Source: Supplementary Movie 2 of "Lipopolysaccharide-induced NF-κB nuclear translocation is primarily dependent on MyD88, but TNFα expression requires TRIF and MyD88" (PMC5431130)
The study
The authors film single living mouse macrophages after lipopolysaccharide (LPS), a bacterial product sensed by TLR4, and test what the two TLR4 adaptor proteins, MyD88 and TRIF, do in NF-κB movement and TNFα promoter activity. They compare wild-type cells with cells lacking one or both adaptors.

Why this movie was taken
It is the wild-type reference for the promoter reporter. The cells are immortalised bone-marrow-derived macrophages stably carrying EGFP-tagged p65 (NF-κB) and mCherry driven by a TNFα promoter. Only the mCherry channel (red) is shown, in one panel labelled "mCherry in WT"; red intensity reports expression from the TNFα promoter, not the TNFα protein itself. LPS is present throughout (500 ng/mL in the matching figure), and imaging began immediately after it was added. Single confocal plane, 0.96 µm thick, 40× objective, one image every 3 min for about 15 h; the printed clock reads 6 min in the first usable frame and 897 min in the last. No scale bar is visible in the frames shown.

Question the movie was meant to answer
Does mCherry fluorescence in individual wild-type macrophages change over time after LPS, and if so when and in which cells?

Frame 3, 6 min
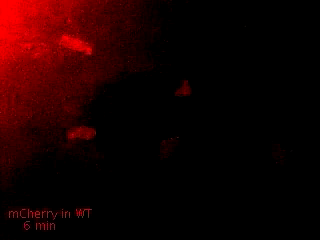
These wild-type macrophages are sentinels for bacteria, and LPS has just reached them. TLR4 senses it and, from other work, signals through two adaptors: MyD88 acts early from the plasma membrane, and TRIF acts after the receptor enters endosomes. Both lead to IKK, which marks IκB for destruction and frees p65 to enter the nucleus and bind κB sites in genes such as TNFα. Here the TNFα promoter also drives mCherry, so the experiment asks when each cell with both adaptors switches that promoter on. The reporter lags, because mRNA must be made and translated and mCherry must mature, typically over tens of minutes.

The cells are still at baseline. At 0 and 3 min only the elongated upper cell has detectable mCherry, probably from basal promoter activity, perhaps with some autofluorescence. The glow at 6 min was absent then and also floods the paired EGFP-p65 recording of this field, so it is stray light, not a cell response. It lifts four more cells above the black level: a lower left cell, a tapered cell, a fainter neighbour below that, and a trace at the right edge of the group. Their brightness partly follows the glow, so it cannot rank their promoter activity.

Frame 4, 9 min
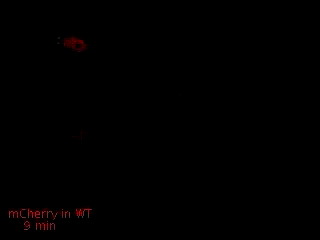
The macrophages have most likely not changed their promoter output between 6 and 9 min. The glow is gone and the mCherry picture is back to its 0 to 3 min state, so the other cells vanish because the stray light ended, not because LPS repressed their promoters or mCherry was lost. The 6 min frame is therefore a poor baseline; the dark field around it is the better one.

The upper elongated cell again holds weak but clear mCherry around a dark interior gap, while the lower left cell is barely detectable and the others lie below detection. Only the upper macrophage thus starts with clearly measurable reporter.

Underneath, the signal has already arrived. In the paired p65 recording, nuclei that stood out as p65-poor holes at 0 to 3 min have filled by 9 min in several cells, including those without mCherry. That implies IκB breakdown within minutes. New mCherry must still wait for transcription, translation and maturation.

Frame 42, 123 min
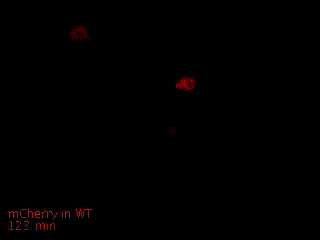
Individual macrophages are now accumulating TNFα-promoter-driven mCherry, and they do so at different times. One cell to the right of the upper cell is first detectable at about 78 to 81 min, clearly filled by 105 min, and brighter than the upper cell by 123 min. A second cell below it shows its first specks at about 117 min. The upper cell stays roughly level or dips slightly, so brighter illumination cannot explain the rise.

In the paired p65 recording, the first responder holds p65 in its nucleus from about 9 to 60 min, loses it by about 72 min and regains it by about 120 min. Its mCherry therefore appears roughly 70 min after the first entry, the delay expected for transcription, translation and maturation, and the new visit could feed more.

The upper cell still carries mostly pre-existing mCherry around a recurring dark interior region. The lower left cell drops to scattered specks by about 48 min, yet p65 shows it is still there with p65 in its nucleus, so p65 entry alone has not produced detectable reporter. Starting brightness did not predict who responded first.

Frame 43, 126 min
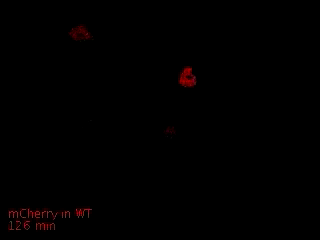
The first responder is actively remodelling its cell body while it carries its new mCherry. Within 3 min it goes from a flattened oval to a taller, notched shape, with a lobe extending away from the second responder. The other two visible cells barely move, so this is the cell's own motion rather than stage drift. Actin-driven protrusion is the likely cause, and in other work LPS stimulates macrophage spreading, ruffling and macropinocytosis, though actin is not labelled here.

Its mCherry-poor interior spot is clearer, lying just inside the notch. The paired p65 recording shows a dim spot in the same place in a cell whose p65 has spread throughout, so a compartment that holds little of either protein sits there. A nucleolus is a good candidate, since the nucleus itself is filled with p65; a vacuole remains possible.

The cell is brighter and larger in section, but the new shape puts different cytoplasm in the plane, so one interval cannot show a jump in promoter output. The upper cell and the faint second responder show no convincing gain.

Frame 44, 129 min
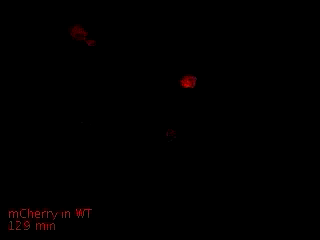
The two brighter macrophages are reshaping quickly, with no convincing change in promoter output. The first responder has lost the lobe it had at 126 min and is compact again, while its lower edge stays nearly in place. Its section shrinks by about a third but its average mCherry is unchanged, so the lobe was probably a short-lived ruffle or protrusion that retracted or left the thin section.

The mCherry-poor spot fades to a small dim patch but is not lost: the paired p65 recording still shows a compact p65-poor spot in the same part of the cell. A structure that outlasts the lobe cannot be just a fold or cup beside it. A nucleolus or vacuole lying partly out of the plane fits better.

The upper cell now has a small lobe on the side facing the first responder, joined by a narrow neck. EGFP-p65 fills the same lobe and neck, so this is the cell's own protrusion, carrying existing cytoplasm, rather than a separate cell or new expression. The second responder remains faint, without clear gain.

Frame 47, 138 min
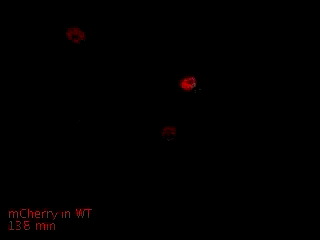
The second responder now clearly carries TNFα-promoter-driven mCherry, so a second macrophage has joined the response. It stays faint and speckled through 132 min, then fills in at 135 min and holds that level at 138 min. Most of that step occurs within 3 min, which is fast for synthesis and maturation alone. Gradual accumulation, with dim signal crossing the detection limit, probably explains it. The other cells do not step up with it, which argues against brighter illumination. It fills about 30 min after the first responder, and the paired p65 recording shows p65 entering its nucleus just as early. The difference therefore probably lies downstream of the first p65 entry, or in how strongly each promoter responds.

The first responder stays brightest, pushing out a tapered process at 132 min and rounding up by 135 min. The upper cell's lobe vanishes, returns thinner and vanishes again, favouring a protrusion moving in and out of the plane. Its mCherry-poor interior persists, almost ringed by cytoplasm, and is smaller than the p65-poor nucleus seen at 123 min in the paired recording. A structure inside the nucleus is therefore likelier than exclusion from the whole nucleus.

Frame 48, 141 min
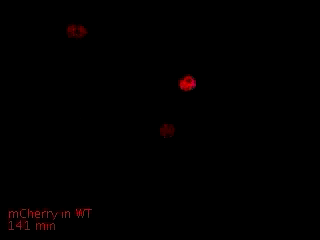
The two responding macrophages keep accumulating TNFα-promoter-driven mCherry, and their differences in level persist: the first responder is still far brighter than the second. Its average signal rises by about 30% within 3 min while its section grows only slightly. That is quick for new protein alone, so a favourable shift of cytoplasm into the thin section probably adds to continuing synthesis. In the paired p65 recording both responders hold p65 in their nuclei, which would support further transcription.

The second responder now shows a nearly complete, evenly filled cell body. Its lower part, which held only specks at 138 min, has filled while the rest brightens little, as expected when dim signal crosses the detection limit.

The first responder's sharp mCherry-poor spot near its upper edge coincides with a small p65-poor spot in a cell otherwise filled with p65. It is present without any lobe, so it is an internal structure; a nucleolus is likelier than a macropinosome, though neither is labelled.

The upper cell has flattened and extended a short point toward the first responder. Its interior gap has narrowed, which fits reshaping without clear new promoter output.

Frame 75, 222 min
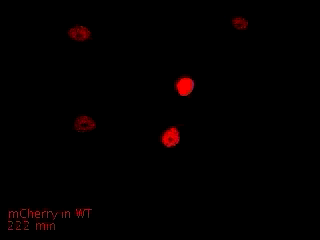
The wild-type macrophages are in a sustained phase of TNFα-promoter reporter output, and more of them have joined. The second responder's mCherry climbs steadily through several shape changes, so real accumulation now outweighs focus effects. The first responder also brightens; parts of it reach the display ceiling from about 156 min, which hides further gain. The left cell and one at the upper right show only specks up to about 168 min and fill in between about 175 and 200 min. The upper cell's total signal roughly doubles from 141 to 222 min, so it too is now making reporter.

The paired p65 recording helps explain the spread. The left cell is the early one that dropped below detection, visible there throughout with p65 in its nucleus, so it is a late reporter but not a late p65 responder. The two leading cells let p65 out at about 200 min and take it back, so NF-κB is pulsing in them.

A single small mCherry-poor spot recurs in several cells. It is smaller than the nucleus outlined when p65 is outside, favouring a nucleolus over chance vacuoles.

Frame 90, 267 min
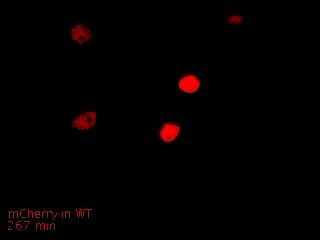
The wild-type macrophages are still accumulating TNFα-promoter reporter about 4.5 h after LPS, at very different levels. The second responder gains mCherry steadily through several reshapings, and by 267 min about a quarter of its section is at the display ceiling. The left cell roughly doubles its total signal from 222 min and the upper-right cell gains almost as much despite flickering as it reshapes. The upper cell gains only about a sixth, so it is approaching a plateau. The first responder stays saturated, which hides its current balance; it points and rounds up repeatedly, remaining motile.

All share the same LPS, so differences in TLR4 signalling, p65 dynamics, chromatin or reporter integration are plausible causes. The paired p65 recording shows one of these directly: p65 moves out of and back into the nuclei of the two strong responders, while it stays mostly nuclear in the left and upper-right cells.

The mCherry-poor spot is small and round, and lies off-centre in the upper and left cells at 267 min. In the left cell it matches a p65-poor spot inside a p65-filled nucleus, as a nucleolus would. In the second responder it fades as the surrounding signal saturates.

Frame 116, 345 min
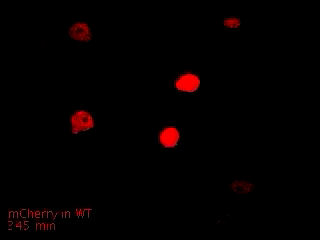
The wild-type macrophages are still building up TNFα-promoter reporter almost 6 h after LPS, and the readable gain is in the weaker cells. The left cell climbs by about 70% through several shape changes, and the upper-right cell flickers as it reshapes but ends clearly brighter than at 267 min. The upper cell has stopped gaining and is at or just past its peak.

A further macrophage appears at the lower right, as specks at 300 to 318 min and a faint cell body by 345 min. In the paired p65 recording it is already a well-filled cell of steady brightness, so it is accumulating reporter rather than moving into focus. Its promoter may have started late or run weakly for hours; TNFα secreted by neighbours could contribute, but that is a guess. Faint specks beside the upper cell coincide with another macrophage visible through p65, so an eighth cell is probably hovering at the detection limit.

The new cell's mCherry-poor interior lies within its p65-poor nucleus, as a nucleolus would. Both early responders are saturated. Their p65 re-enters the nucleus once more, so further promoter activity there is plausible but unreadable.

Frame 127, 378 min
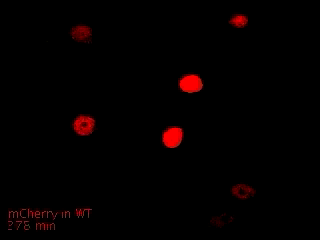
Weakly responding wild-type macrophages are still adding TNFα-promoter reporter more than 6 h after LPS. The upper-right cell gains most clearly, with nearly half as much total signal again as at 345 min, and the lower-right cell doubles around its mCherry-poor interior. Below it, faint specks stay in one place and grow into a broken cell body by 378 min, a further mCherry-positive macrophage. Its p65 signal is steady meanwhile, so slow accumulation explains this better than entry into the thin section.

The left cell points, flattens and rounds up with mCherry near its plateau. Its dark spot persists throughout, which makes a short-lived macropinosome unlikely. In the upper cell the gap stretches into a slit as the cell widens, then fades. That slit lies inside the larger p65-poor nucleus, so a nucleolus deforming or turning with the nucleus fits it.

The upper cell loses roughly a fifth of its mCherry while its p65 signal holds, so synthesis has probably fallen below protein loss rather than the cell shifting in focus. Both early responders remain saturated, hiding whether their promoters are still active.

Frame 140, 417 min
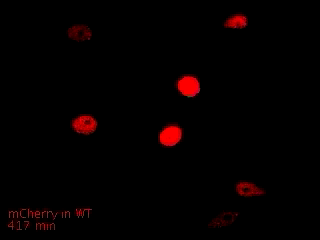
Weakly responding wild-type macrophages keep accumulating TNFα-promoter reporter at almost 7 h. The lower-right cell gains by about two thirds and, by 411 to 417 min, draws its cytoplasm into a tapered process pointing away from its mCherry-poor interior. The faint cell below it is now clearly a macrophage, a spindle-shaped body around a ring-like gap. Its mCherry keeps rising to 417 min while its p65 signal does not, so synthesis rather than spreading into the thin section accounts for the gain.

The upper cell continues to dim while these neighbours brighten, which argues against falling illumination, and its p65 signal and outline are undiminished, which argues against flattening or a focal shift. Its promoter output has probably dropped below losses from protein turnover and bleaching. The upper-right and left cells reshape near their plateaus, with at most a small gain.

The left cell's dark spot moves off-centre yet persists. p65 has gradually been leaving this cell's nucleus, and the spot sits inside the resulting p65-poor area, which favours a nucleolus. A faint speck also shows within the second responder, mostly masked by saturation. Both early responders remain saturated, so their current promoter activity is unreadable.

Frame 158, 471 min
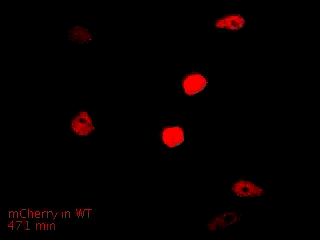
The wild-type macrophages are moving from shared accumulation to diverging reporter balances at nearly 8 h. The upper cell keeps losing mCherry, about a third of it since 417 min, and by 462 to 471 min its interior gap merges into a faint, grainy body. Its p65 signal rises meanwhile, so thinning or loss of focus cannot explain the decline; new synthesis has probably fallen below protein loss and bleaching.

The left cell has now passed its peak. It stays level to about 430 min, then slips by roughly 15% with its section unchanged, through several shapes and the blunt lobe it pushes out at the end. p65 has by now largely left its nucleus, which fits weaker promoter drive, though lower reporter does not itself prove shut-off. The lower-right cell still gains, the spindle-shaped cell below gains slightly, and the upper-right cell compacts by 444 min, then extends a tapered process and ends modestly brighter.

The second responder's dark speck recurs through most of the interval, a persistent structure largely masked by saturation. Both early responders still reshape, but their promoter activity remains unreadable.

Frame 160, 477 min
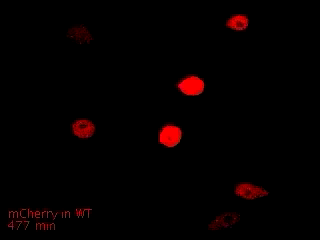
The wild-type macrophages are mainly remodelling, with no convincing change in TNFα-promoter output, as expected when a reporter protein is followed for only 6 min. The upper-right cell loses most of its tapered process by 474 min while its opposite edge moves slightly outward, fitting a retracting tail drawn in behind a shifting cell body. The left cell also pulls in its blunt lobe and rounds up. The first responder rounds up by 474 min, then pushes out a new point, while the lower-right cell sharpens its process. These different movements rule out stage drift; actin protrusion and myosin contraction probably drive them, though neither is labelled.

The lower-right cell's mCherry-poor interior blurs within 3 min, and its p65-poor nucleus looks less hollow in the paired recording at 474 min too. The nucleus and the structure within it therefore probably moved partly out of the thin section rather than filling with new reporter. The second responder's speck persists through its rounding. The upper cell stays faint without measurable change over these 6 min, while promoter activity in both saturated responders remains hidden.

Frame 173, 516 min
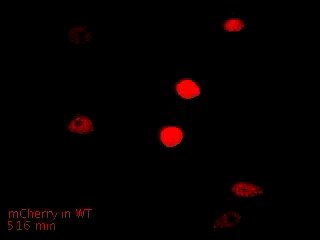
The wild-type macrophages split further: two weak responders are losing reporter while the others hold it, and no new responder is visible by 516 min. The upper cell's mCherry falls until only a faint outline remains. Its p65 signal keeps rising, so it has not left the section, and weak synthesis combined with turnover and bleaching fits best. Its interior gap reappears at 516 min, so the earlier merging with the grainy body was probably a focus or signal-level effect, not loss of the structure.

The left cell joins the decline, losing nearly a fifth of its mCherry in about 40 min as it elongates, rounds and broadens around its persistent dark spot. p65 is now mostly outside its nucleus, as expected if promoter drive has weakened. The upper-right cell swings its pointed end from one side to the other and back, then compacts, with mCherry near its plateau. The lower-right cell's process blunts and partly returns, while the spindle-shaped cell only flickers.

The second responder's speck is faint near the end of the interval, through movement out of plane or masking by saturation. Promoter activity in both saturated responders remains unreadable.

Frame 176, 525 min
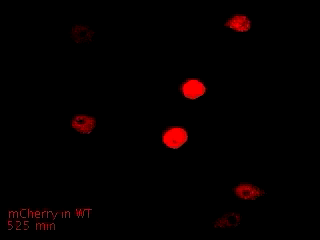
The wild-type macrophages keep remodelling over these 9 min, with steady reporter in the upper-right and lower-right cells and a continuing slow loss in the left cell. The upper cell stays barely above detection, with its interior gap still faintly outlined.

The more informative change is inside the cells. The second responder's speck, faintly present at 516 min, becomes clearer by 522 to 525 min. Reappearance within minutes fits a structure moving back into the thin section better than masking by steadily accumulating mCherry. In the upper-right cell, an mCherry-poor gap opens near the blunt end at 522 min and is gone by 525 min, as the cell carries a point on the opposite side. That is too brief for synthesis or loss of reporter. The paired p65 recording shows the nucleus sitting in that blunt end in both frames, larger than the gap, so mCherry fills most of the nucleus and something within it crosses the plane, probably a nucleolus.

The left cell's spot flattens toward its upper edge, still inside the p65-poor nucleus, again suggesting something mobile with the nucleus. Both early responders remain saturated, hiding their promoter state.

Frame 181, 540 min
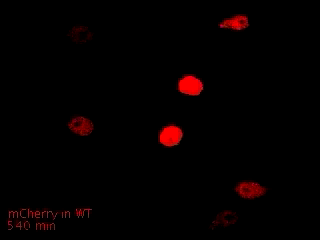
The wild-type macrophages keep remodelling, with no new responder. The upper-right cell is the most informative: an mCherry-poor gap reappears near its blunt end and is clear at 540 min, while the opposite, pointed end shortens, regrows and finally stretches into a thin process. The gap returns to the same end, where the paired p65 recording places a larger p65-poor nucleus throughout. The bulky part of the cell therefore carries the nucleus, mCherry enters most of it, and the gap is probably a nucleolus slipping in and out of the thin section. Its mCherry total is unchanged.

The lower-right cell broadens without losing signal; its total even edges up. The left cell goes on dimming by about a tenth, part of a decline that has lasted well over an hour, so synthesis there has probably stayed below protein loss. The spindle-shaped cell only flickers. The second responder's speck persists but becomes fainter and more slit-like. Promoter activity in both saturated early responders remains unreadable.

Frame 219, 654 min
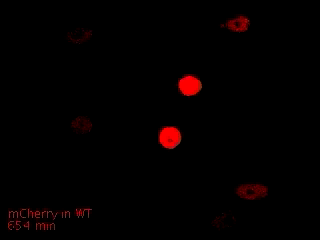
The wild-type macrophages with weaker responses are now losing TNFα-promoter reporter, so net loss has spread to nearly every readable cell. The left cell falls most, continuing until its dark spot is barely outlined. The spindle-shaped cell sinks close to detection, and the upper-right and lower-right cells hold or gain until about 570 to 590 min and then lose roughly a third to two fifths of their signal. The upper cell stays flat just above detection.

The paired p65 signal of the upper-right, lower-right and spindle-shaped cells is steady through this time, so weaker illumination, focal drift or thinning cannot explain their losses. Reduced synthesis combined with mCherry turnover and bleaching fits. p65 has moved out of the nucleus in the left and upper-right cells hours before, and in other work IκBα and A20 feedback restrains NF-κB. The falls are still fast for a normally stable mCherry, so bleaching by repeated imaging, the display's black level or a short-lived reporter probably steepens them.

Both early responders remain saturated, hiding any similar decline. The second responder's speck comes and goes but is clear at 654 min, inside its p65-poor nucleus.

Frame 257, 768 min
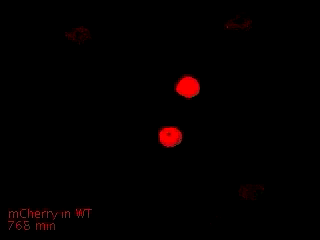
The weakly responding wild-type macrophages keep losing TNFα-promoter reporter, and they fade in sequence. The left cell is reduced to specks by 693 to 711 min and then lost. The spindle-shaped cell is essentially undetectable by 768 min, while the brighter lower-right and upper-right cells fade to faint bodies. Their p65 signal stays steady, so these cells are present and in focus. Synthesis has probably fallen below turnover and bleaching, although this does not prove complete promoter shut-off.

The upper cell goes the other way: its mCherry roughly doubles between about 654 and 717 to 730 min, then partly falls. Its p65 signal and outline also grow, so more cytoplasm in the section probably contributes, alongside possible renewed expression. By 765 to 768 min its p65-poor nucleus looks irregular, an early sign that this cell's state is changing.

The second responder's dark speck travels steadily from the lower part of the cell, along its left side, to the upper part. The p65-poor nucleus makes the same journey with the speck always inside it, so the nucleus is being carried or the cell is rotating, and the speck is most likely a nucleolus. Both early responders stay at or near saturation and mostly compact, hiding any decline.

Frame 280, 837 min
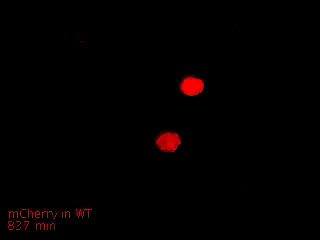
The second responder has now tipped into net loss of TNFα-promoter reporter, becoming readable again as it drops below the display ceiling. It dims from about 770 to 780 min into an evenly grainy body by 837 min, with a similar outline and a steady p65 signal, so spreading, focus or illumination is not the cause. Synthesis has probably fallen below turnover and bleaching; the paired recording shows its nucleus poor in p65 since about 330 min, so the promoter may have quietened hours earlier, hidden by saturation and stable mCherry.

The upper cell undergoes a different change. In the p65 recording its nucleus abruptly stops being visible at 771 min as the cell rounds into an evenly filled disc, and it stays so to 837 min. Breakdown of the nuclear envelope on entering mitosis is a likely reason, early cell death another. Its mCherry fades to specks, as does that of the upper-right and lower-right cells, which keep intact p65-filled bodies. The first responder is still saturated.

The second responder's dark spot vanishes near 780 min, returns at about 790 min, then blurs. Its p65-poor nucleus remains large and clear while mCherry fills most of that area, so mCherry enters the nucleus and the spot is probably a nucleolus.

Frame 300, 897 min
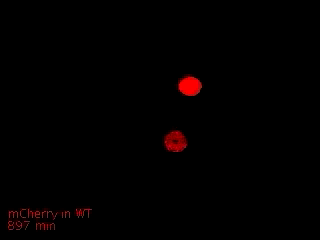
The second responder keeps losing TNFα-promoter reporter to the end of the recording, dimming by nearly a quarter over the hour while its section stays about the same size and becomes rounder. Its p65 signal is steady, so spreading or focus explains little of the loss. Synthesis has probably stayed below turnover and bleaching, although stable mCherry cannot show when its promoter quietened.

The weaker responders are no longer detectable by 897 min. The upper cell's last mCherry specks disappear after about 870 min, and from 879 to 885 min its p65-labelled body breaks into several lobes. This macrophage is probably dying, perhaps after a failed division, but its reporter had already faded. The other faded cells remain whole in the p65 recording, so there lost mCherry means reporter below detection, not cell death.

The second responder's mCherry-poor spot returns by 876 min and persists near the cell centre, inside a much larger p65-poor nucleus that mCherry otherwise fills, as a nucleolus would.

The first responder stays compact and saturated, so its reporter balance remains unknown. Overall, new reporter appeared at different times, from about 78 min onward, reached very different levels, and all the readable cells later declined.

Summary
These macrophages detect LPS through TLR4. From other work, MyD88 and TRIF then activate IKK, IκB is degraded, and p65 drives genes such as TNFα. Here mCherry records accumulated TNFα-promoter output, with a lag for translation and maturation, and persists after transcription falls.

At 0, 3 and 9 min only the upper cell holds clear mCherry; the extra cells at 6 min are lifted into view by a one-frame glow. New mCherry appears in a first macrophage at about 78 min (filled by 105 min) and in a second at about 117 min (filled by 138 min). The left and upper-right cells fill at about 175 to 200 min, while the upper cell rises two- to threefold to a peak near 280 min. Two lower-right neighbours emerge from about 300 and 350 min. The first two reach the display ceiling from about 156 and 230 min.

The upper cell fades from about 350 min, the left from about 430 min, and the other weak responders mostly after 540 to 590 min. The second responder falls from about 770 min. Synthesis has probably dropped below turnover and bleaching in these cells. By 897 min only the first two responders are visible, and the first is still saturated.

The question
Yes: mCherry changes over time in individual wild-type macrophages, with staggered, unequal rises in seven cells and later falls in all six that can be read. The 138, 222 and 378 min frames show the rises; 525 min shows the upper and left cells falling while others hold; 897 min shows the second responder dimmed and the weak cells undetectable. The paired EGFP-p65 recording of this field shows nine cells, so at least one never becomes detectable. Its signal stays steady in most fading cells, so focus or illumination does not explain their losses.

Timing of promoter activity is less clear. Reporter lag delays onset, stable mCherry delays any decline, and saturation hides both early responders' peaks. The falls look fast for a stable protein, so bleaching or the display's black level probably steepens them. In the study's recording of cells lacking both adaptors, many p65-positive cells show no cellular mCherry comparable to this, which supports adaptor dependence if the displays are scaled alike; there is no unstimulated wild-type control here.

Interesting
P65 enters nuclei by about 9 min in several cells, yet their mCherry appears 70 min to nearly 3 h later. In the two strongest responders p65 leaves and re-enters the nucleus several times before staying mostly out from about 330 to 390 min; in the left and upper-right cells it stays nuclear for longer spells. The pulses are clear, but whether they cause stronger output is a guess from very few cells. Unsaturated imaging of many cells with nascent TNFα RNA would test it.

The last two responders are neighbours, and both were already present in the p65 recording. Secreted TNFα could have helped, or their promoters were simply weak or slow. TNF-receptor blockade would test it.

The small mCherry-poor spot lies almost always inside the p65-poor nucleus, at about a tenth to a fifth of its area, and in the second responder both travel together between 654 and 768 min. A nucleolus is the best explanation; a nucleolar stain would settle it.

The upper cell loses its visible nucleus at 771 min and breaks into lobes by 885 min, after its mCherry had faded. Failed division followed by death is a guess; DNA and caspase markers would decide.

